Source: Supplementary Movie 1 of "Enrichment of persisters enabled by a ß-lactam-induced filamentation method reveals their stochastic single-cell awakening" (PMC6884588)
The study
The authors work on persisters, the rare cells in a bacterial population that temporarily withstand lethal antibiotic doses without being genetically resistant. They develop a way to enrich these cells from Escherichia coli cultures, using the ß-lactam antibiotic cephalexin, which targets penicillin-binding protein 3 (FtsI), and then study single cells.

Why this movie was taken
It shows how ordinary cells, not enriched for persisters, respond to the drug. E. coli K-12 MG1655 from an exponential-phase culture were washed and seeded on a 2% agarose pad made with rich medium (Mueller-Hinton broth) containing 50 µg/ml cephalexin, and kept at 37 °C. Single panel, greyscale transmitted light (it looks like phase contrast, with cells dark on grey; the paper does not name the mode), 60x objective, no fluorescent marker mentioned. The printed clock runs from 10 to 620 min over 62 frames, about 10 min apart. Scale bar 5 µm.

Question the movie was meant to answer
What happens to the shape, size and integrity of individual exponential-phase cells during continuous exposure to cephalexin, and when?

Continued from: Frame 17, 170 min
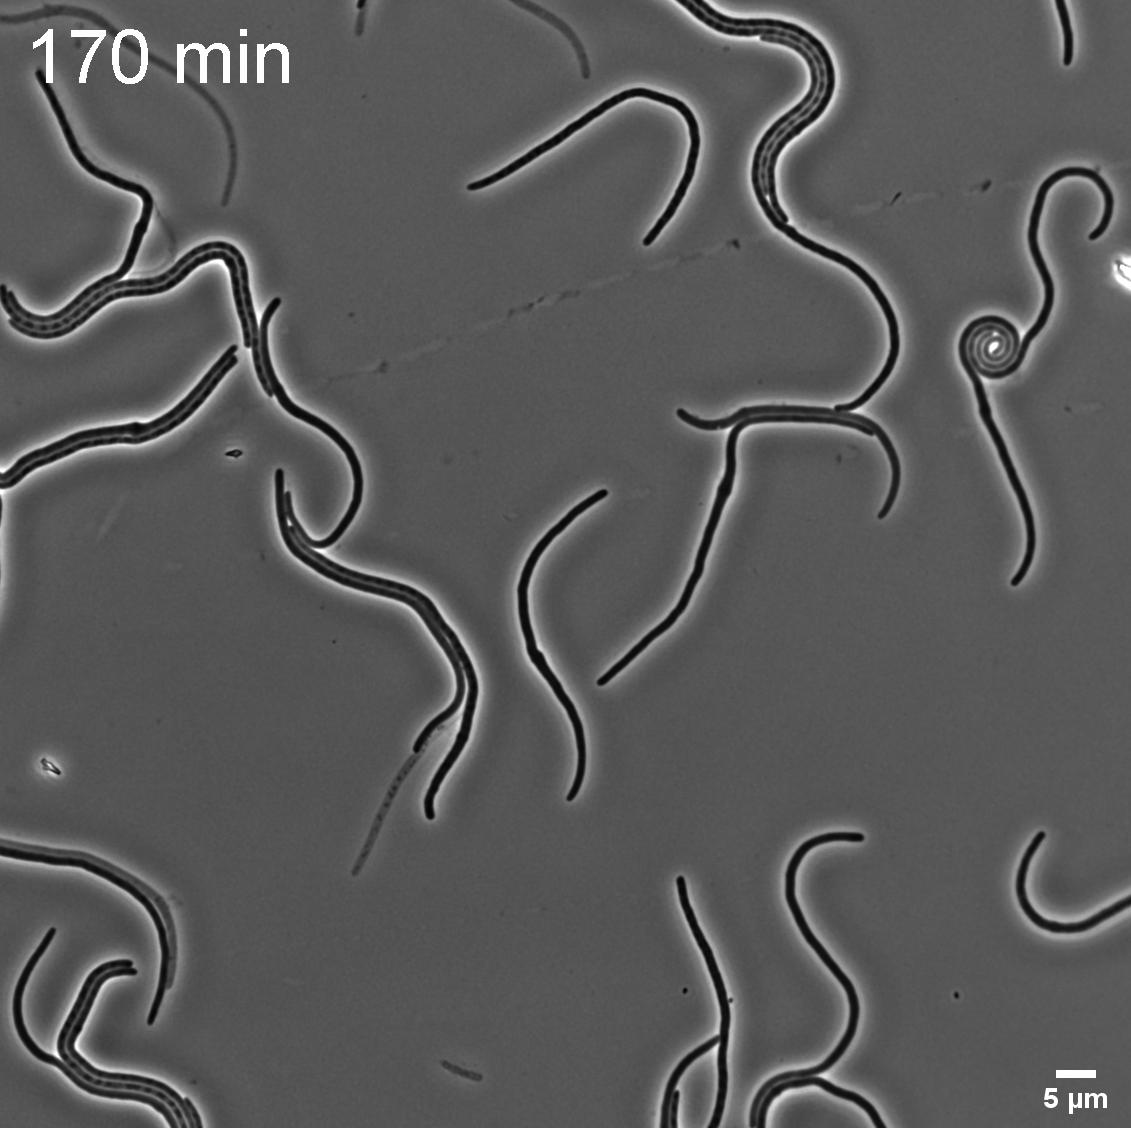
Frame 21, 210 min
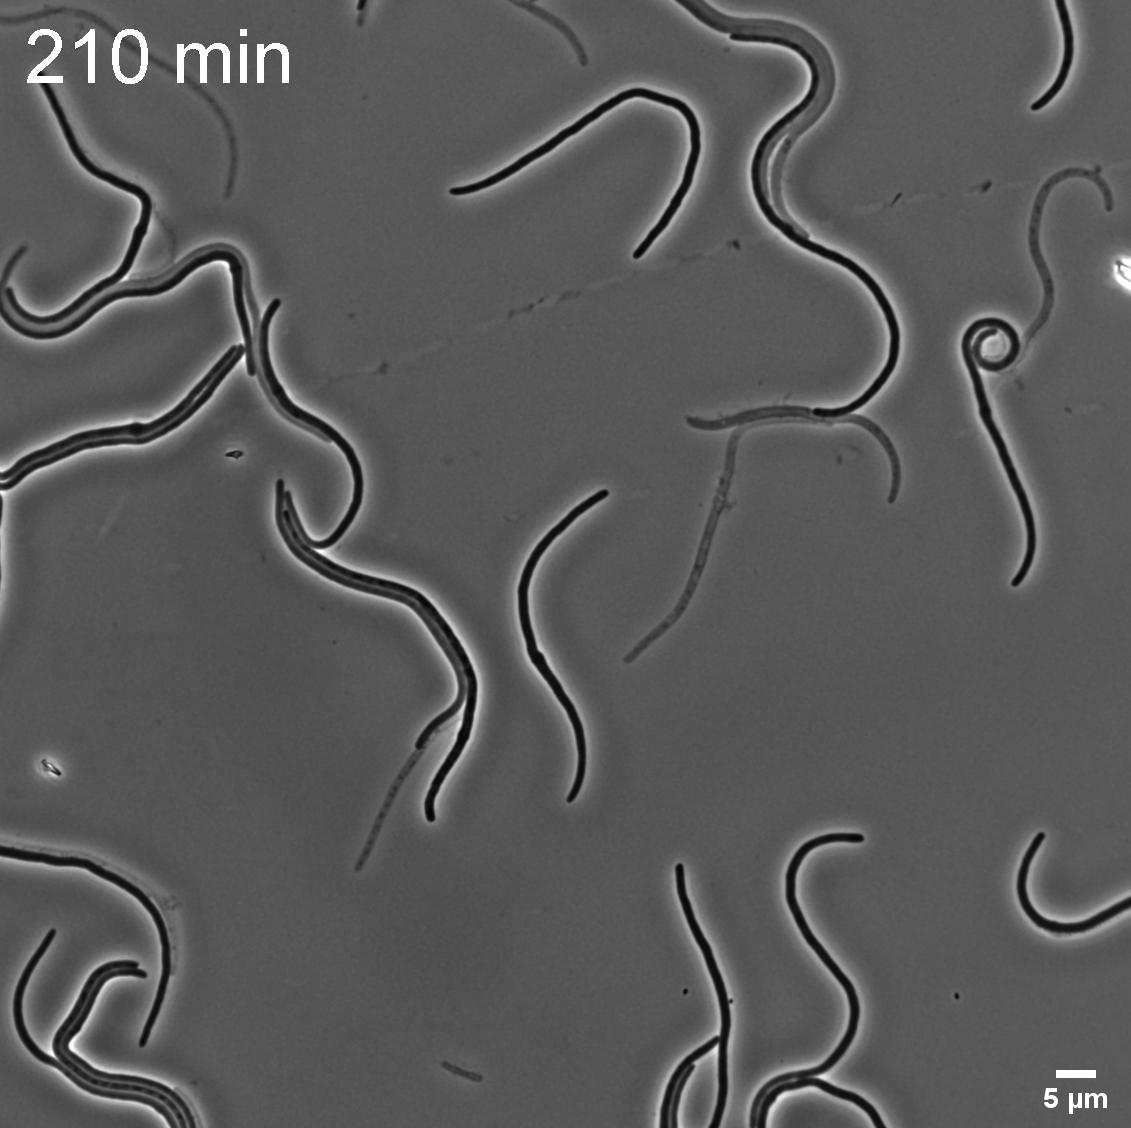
Envelope failure continues while elongation slows or stops in most survivors. The lower arm of the T-shaped group emptied by 180 min, and shreds of material project from the ghost at the very place where that arm had been visibly thickened at 150-170 min. This is strong evidence that it burst at the thickening, where the wall was presumably weakest. The filament across it went on paling, with fine threads beside it, confirming the suspected leak. One spiral partner instead greyed progressively from 180 to 210 min, so some breaches probably drain slowly rather than within one step. The neighbour wrapped beside the long S-shaped filament became pale by 200-210 min, and one filament of the upper-left bundle by 210 min; the filaments beside them remain dark.

Emptied filaments also shorten: the free pole of the T-group arm drew back about 4 µm, and that of the spiral partner somewhat less. Turgor had probably been stretching the sacculus, which recoiled elastically without it.

The mid-field filament and several others have not measurably lengthened in 40 min, and the arched filament gained only about 10%, though a few poles still advanced 3-7 µm. Arrest with a dark cytoplasm shows retained contents, not viability or persistence. The mid-field and left-pair thickenings persist without rupture, and I see no division.

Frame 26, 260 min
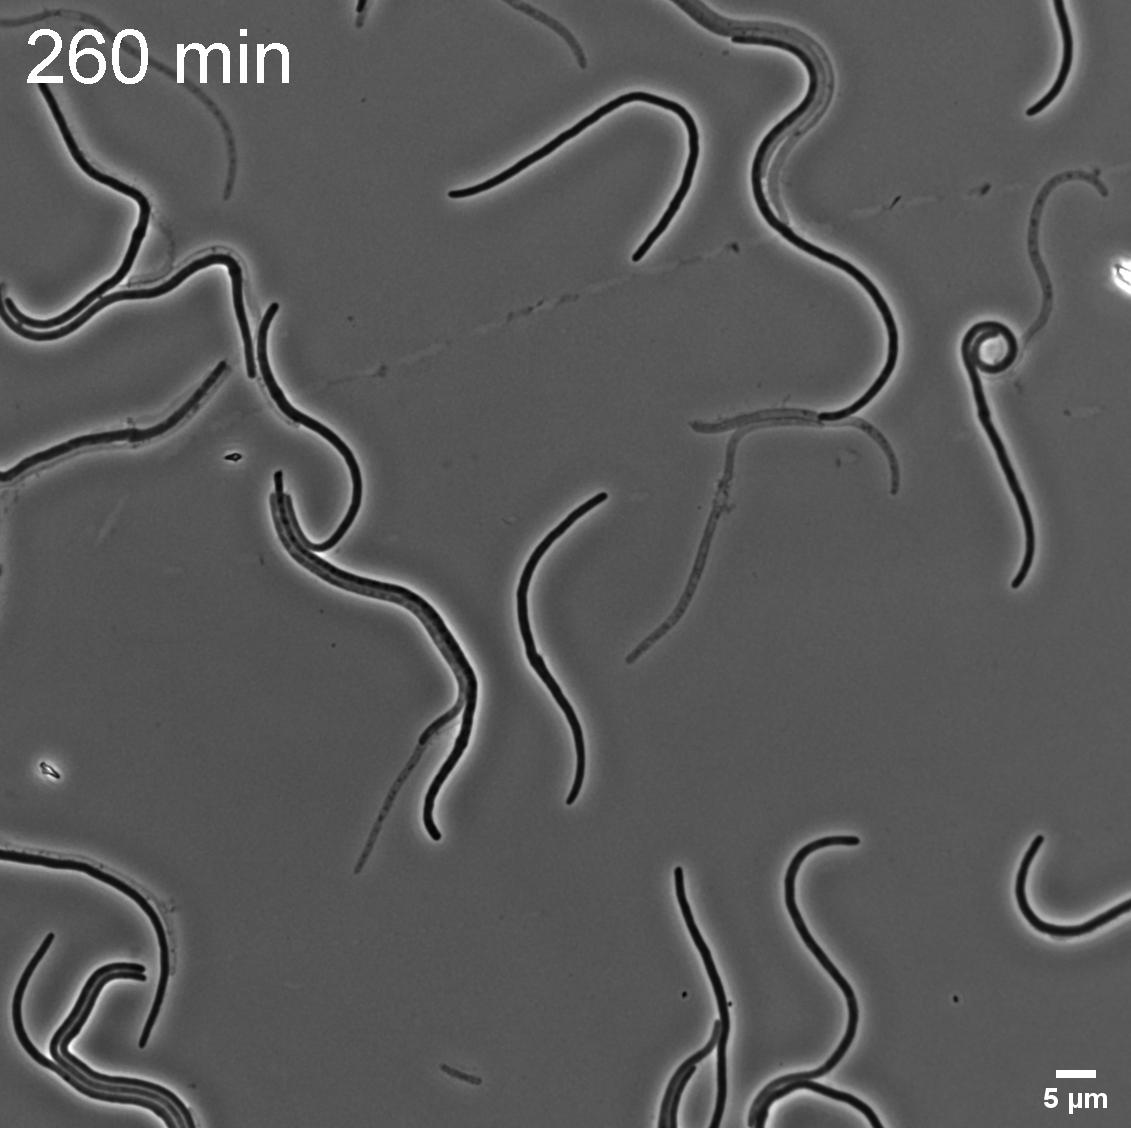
Growth has almost stopped across the population, while envelopes keep failing one cell at a time. The mid-field, arched and lower S-shaped filaments show no measurable elongation over 50 min, yet stay mostly thin and phase-dark. Their membranes still hold cytoplasm, but this does not show whether they could recover.

A filament at the left edge empties by 220 min. In the tight pair nearby, a small body of material appears outside the wall beside the old thickening by 220 min, while both partners are still dark. One partner then empties between 230 and 240 min, and the pair's free end draws back by about 2-3 µm, which fits turgor loss, although the darker partner may have been pulled along. A thickened site can thus shed material before the filaments there lose their contents.

In the central bundle, one filament greys gradually between about 240 and 260 min, suggesting a slow leak. Beside it, a dark upper pole emerges and advances nearly 5 µm between 240 and 260 min, mostly in the last 10 min, while a dark pole at the lower end advances about 2 µm. If they belong to one filament, opposite outward motion means it is still elongating, perhaps eased by its neighbour's loss of stiffness; two filaments sliding separately is the alternative. I see no division.

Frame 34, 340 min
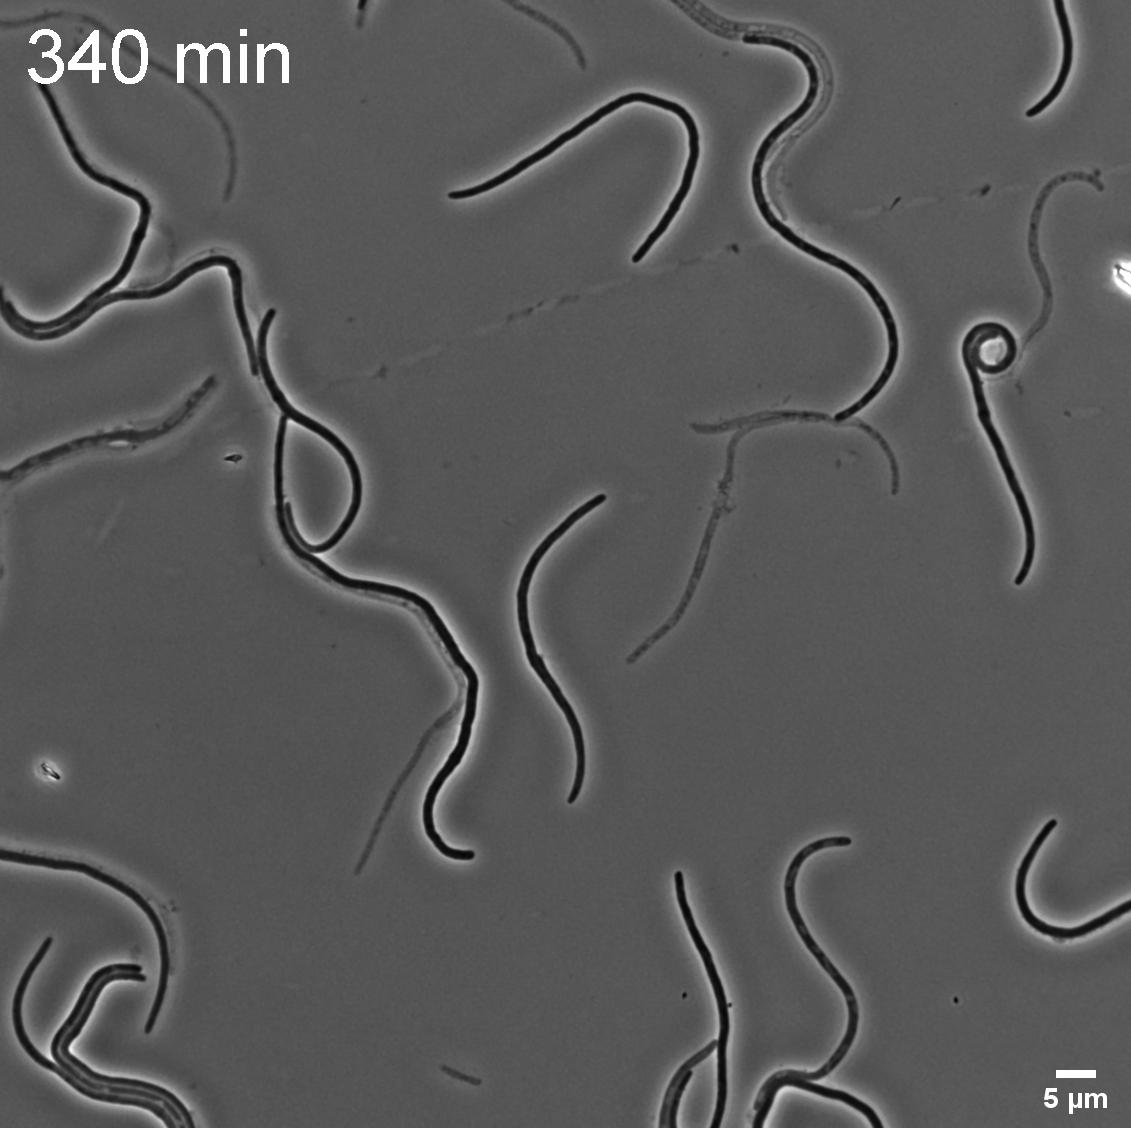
Most survivors remain arrested, and some now seem to be losing cytoplasm and turgor slowly. The long S-shaped filament turns mottled while its two visible ends draw back about 1.5-2 µm each. The lower S-shaped filament also greys in patches and shortens slightly. Slow leakage or cytoplasmic reorganisation could cause this; phase contrast cannot distinguish them.

The remaining partner of the left pair empties gradually between about 270 and 320 min, and its free pole recoils about 2 µm. A bright lens-shaped space widens by 300 min alongside its thickening, where its already emptied partner lies. This is more likely a gap opening between the two envelopes as they shrink than a hole in one filament, so it does not locate a breach.

In the central bundle, the greying filament becomes a ghost by 330 min. The dark neighbour's poles advance roughly 7 and 5 µm in opposite directions, the upper one by nearly 4 µm between 310 and 320 min. Outward motion at both ends favours continued elongation over sliding, perhaps with mechanical release as its partner collapsed. The hooked filament also gains 2-3 µm, mostly by 280 min, so growth capacity persists in a minority, without visible division. A tiny knob projects from the hook's outer curve, possibly extruded envelope, yet the cell stays dark.

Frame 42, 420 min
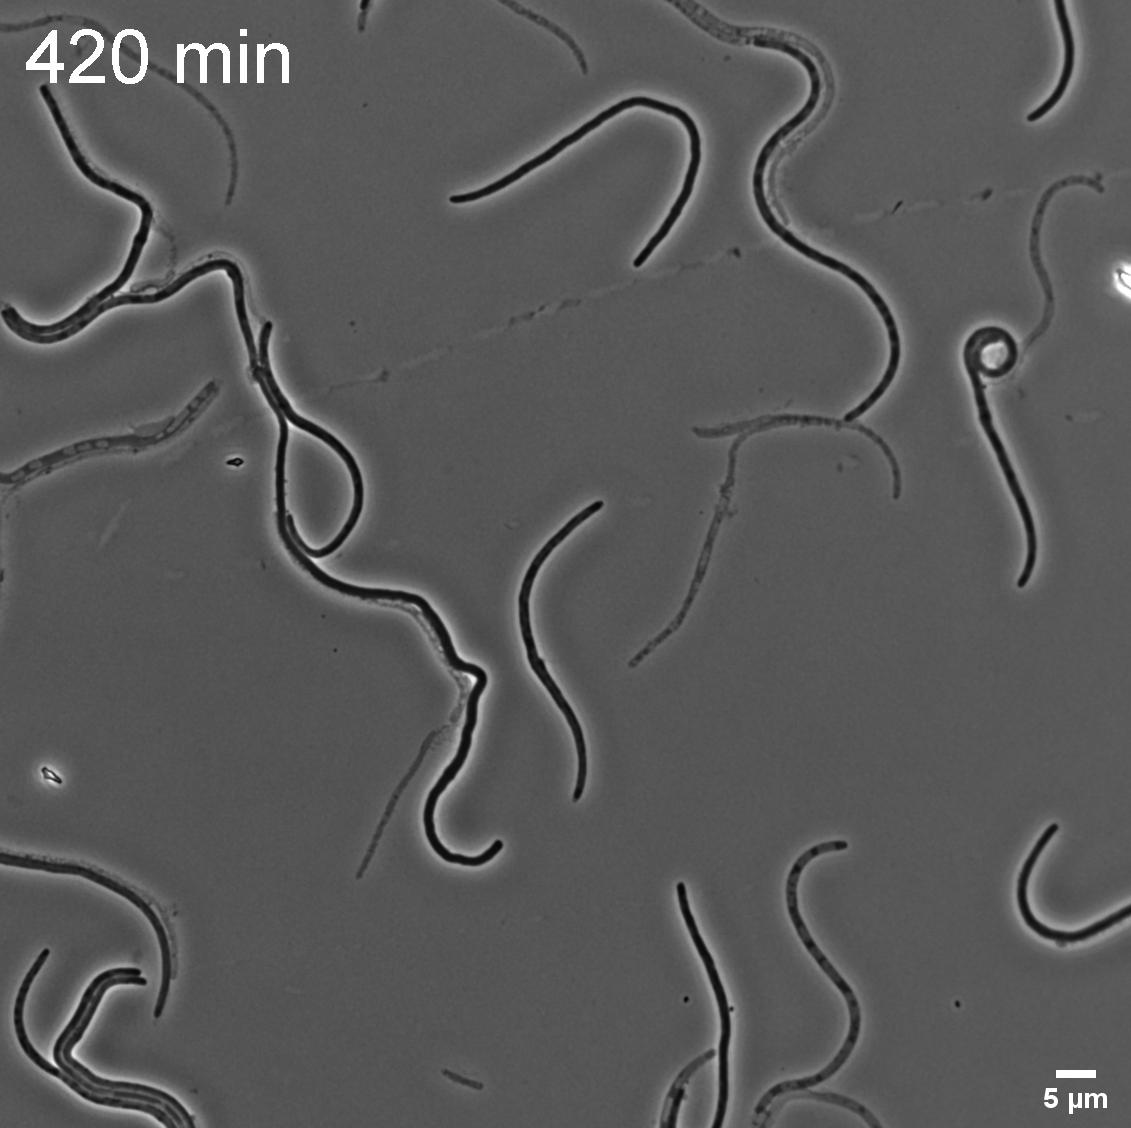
Only one filament, in the central bundle, still clearly elongates, while turgor and cytoplasm go on being lost elsewhere. Its upper pole advances about 6 µm, mostly by 380 min, then stalls alongside the upper filaments. Its lower pole gains about 4 µm. Between 380 and 390 min its existing bend folds into a tight kink, so it probably buckled as new side wall lengthened a cylinder that could no longer slide freely. The cell stays dark and does not divide.

Beneath the lower S-shaped filament, a dark neighbour becomes a ghost between 350 and 360 min, within one frame step. The lower-left curved filament pales more gradually and recoils about 2 µm, and the upper-left bundle also greys, with faint membrane-like material beside it.

The lower S-shaped filament and the left-pair ghosts now show repeated pale intervals. These may be nucleoids or gaps in condensed cytoplasm, and their spacing along the cell suggests an undivided but internally compartmentalised cytoplasm. The mid-field filament stays dark but begins to shorten, from about 47.5 to 45.5 µm, and its lower tip starts to pale, so turgor or water loss probably begins before any rupture. The arched and hooked filaments remain dark and arrested.

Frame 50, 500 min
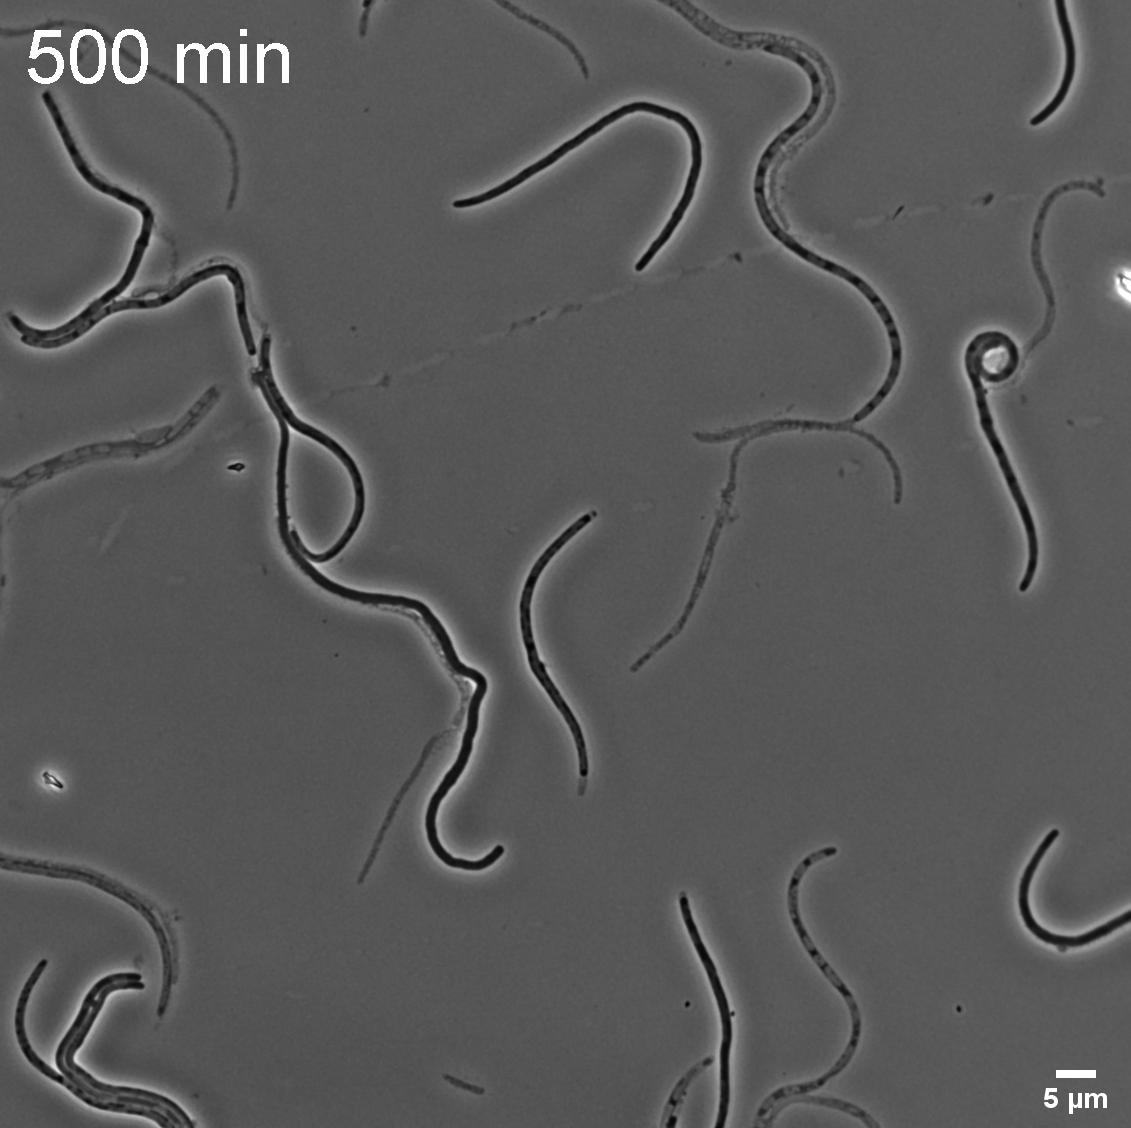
Elongation has now stopped even in the last growing filament: its lower pole holds position and its kink does not tighten, though it stays dark. The dominant process is slow shrinkage of arrested cells.

Cytoplasm is withdrawing from both poles of the mid-field filament, leaving pale tips, the longer one about 2 µm at the lower end. This resembles plasmolysis, with the protoplast pulling in while the sacculus keeps its shape, but local leakage could look similar. The upper bundle's outer filament becomes patchy and its poles draw back about 2-3 µm, opening a gap by about 460 min where it had met the central bundle. Because its other end also retreats, recoil explains the gap better than late division, although separation at an unresolved junction remains possible. The looped and lower S-shaped filaments also shorten slightly.

The lower-left curved filament fades to near-ghost contrast, and mottling spreads through the long S-shaped filament. The arched and hooked filaments stay intact and arrested.

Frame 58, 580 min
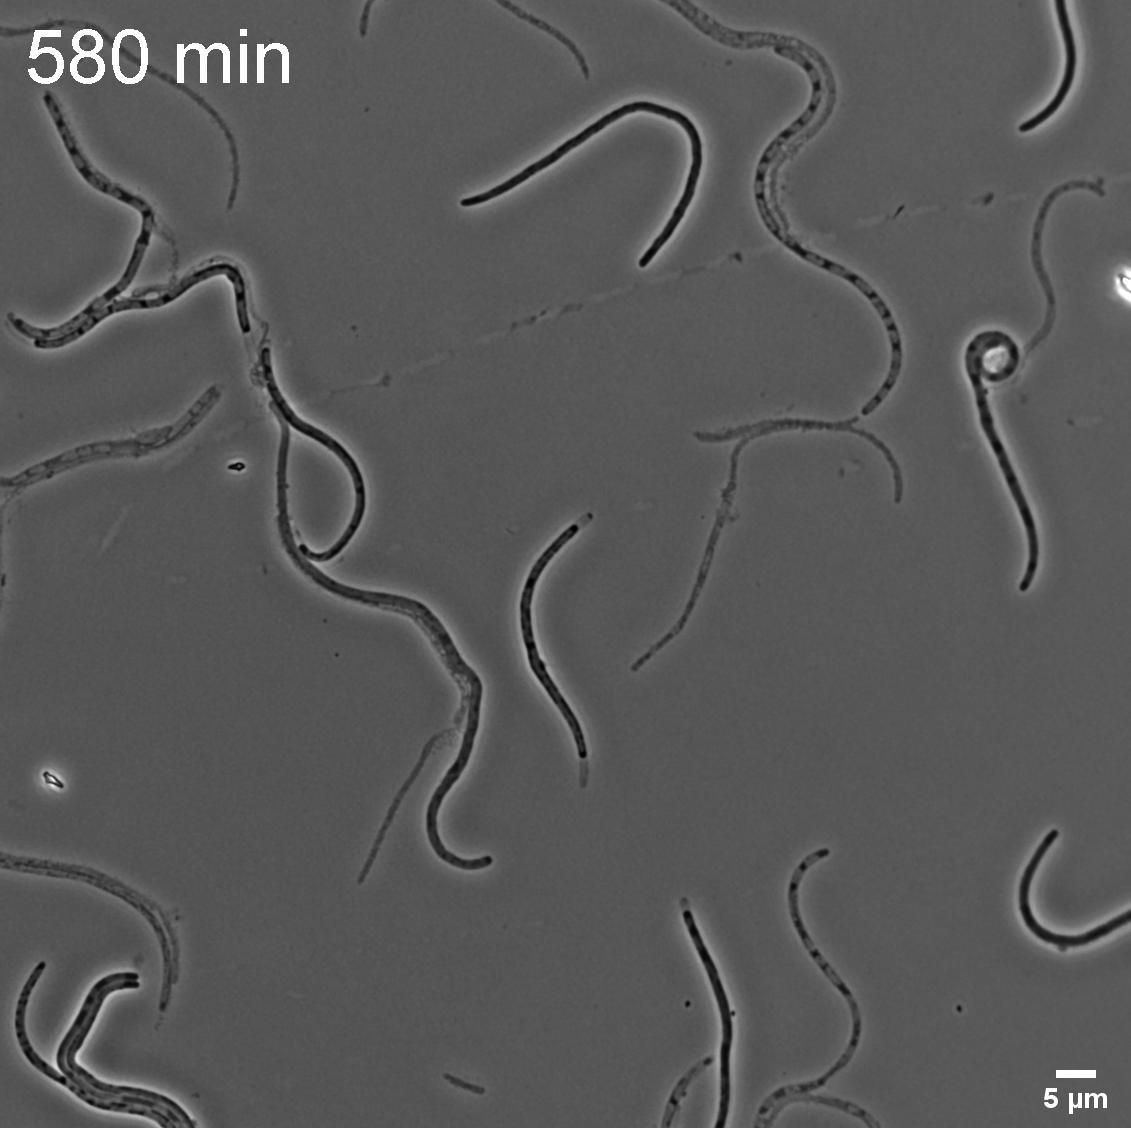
The last filament to elongate, in the central bundle, is now losing its contents. It stays dark and kinked to 530 min, then greys progressively along its length from about 540 min, more like a slow leak than sudden lysis. As it pales, the tight kink opens and both poles draw back, the lower by roughly 2 µm and the upper by about 3. Loss of turgor would shorten the stretched sacculus and release the compression, supporting buckling rather than a stalled septum as the kink's cause. Late growth therefore did not protect this cell.

In the mid-field filament, dark cytoplasm retreats by a further 4-5 µm, from about 39.5 to 35 µm, lengthening the lower pale tip to nearly 4 µm, while the outer outline shortens by only about 2 µm. This strengthens the plasmolysis-like reading, with modest recoil of the sacculus as well. A straight filament at the lower edge develops a similar tip. The looped, upper-left-bundle and long S-shaped filaments shorten and become patchier, and the surviving spiral partner is also banded.

The hooked filament remains dark and static, still with its small external knob. The pole at the top-right edge, steady until 570 min, shifts outward by about 1.5 µm in a single step as the cell's curve changes, which looks more like passive displacement than growth. I see no division.

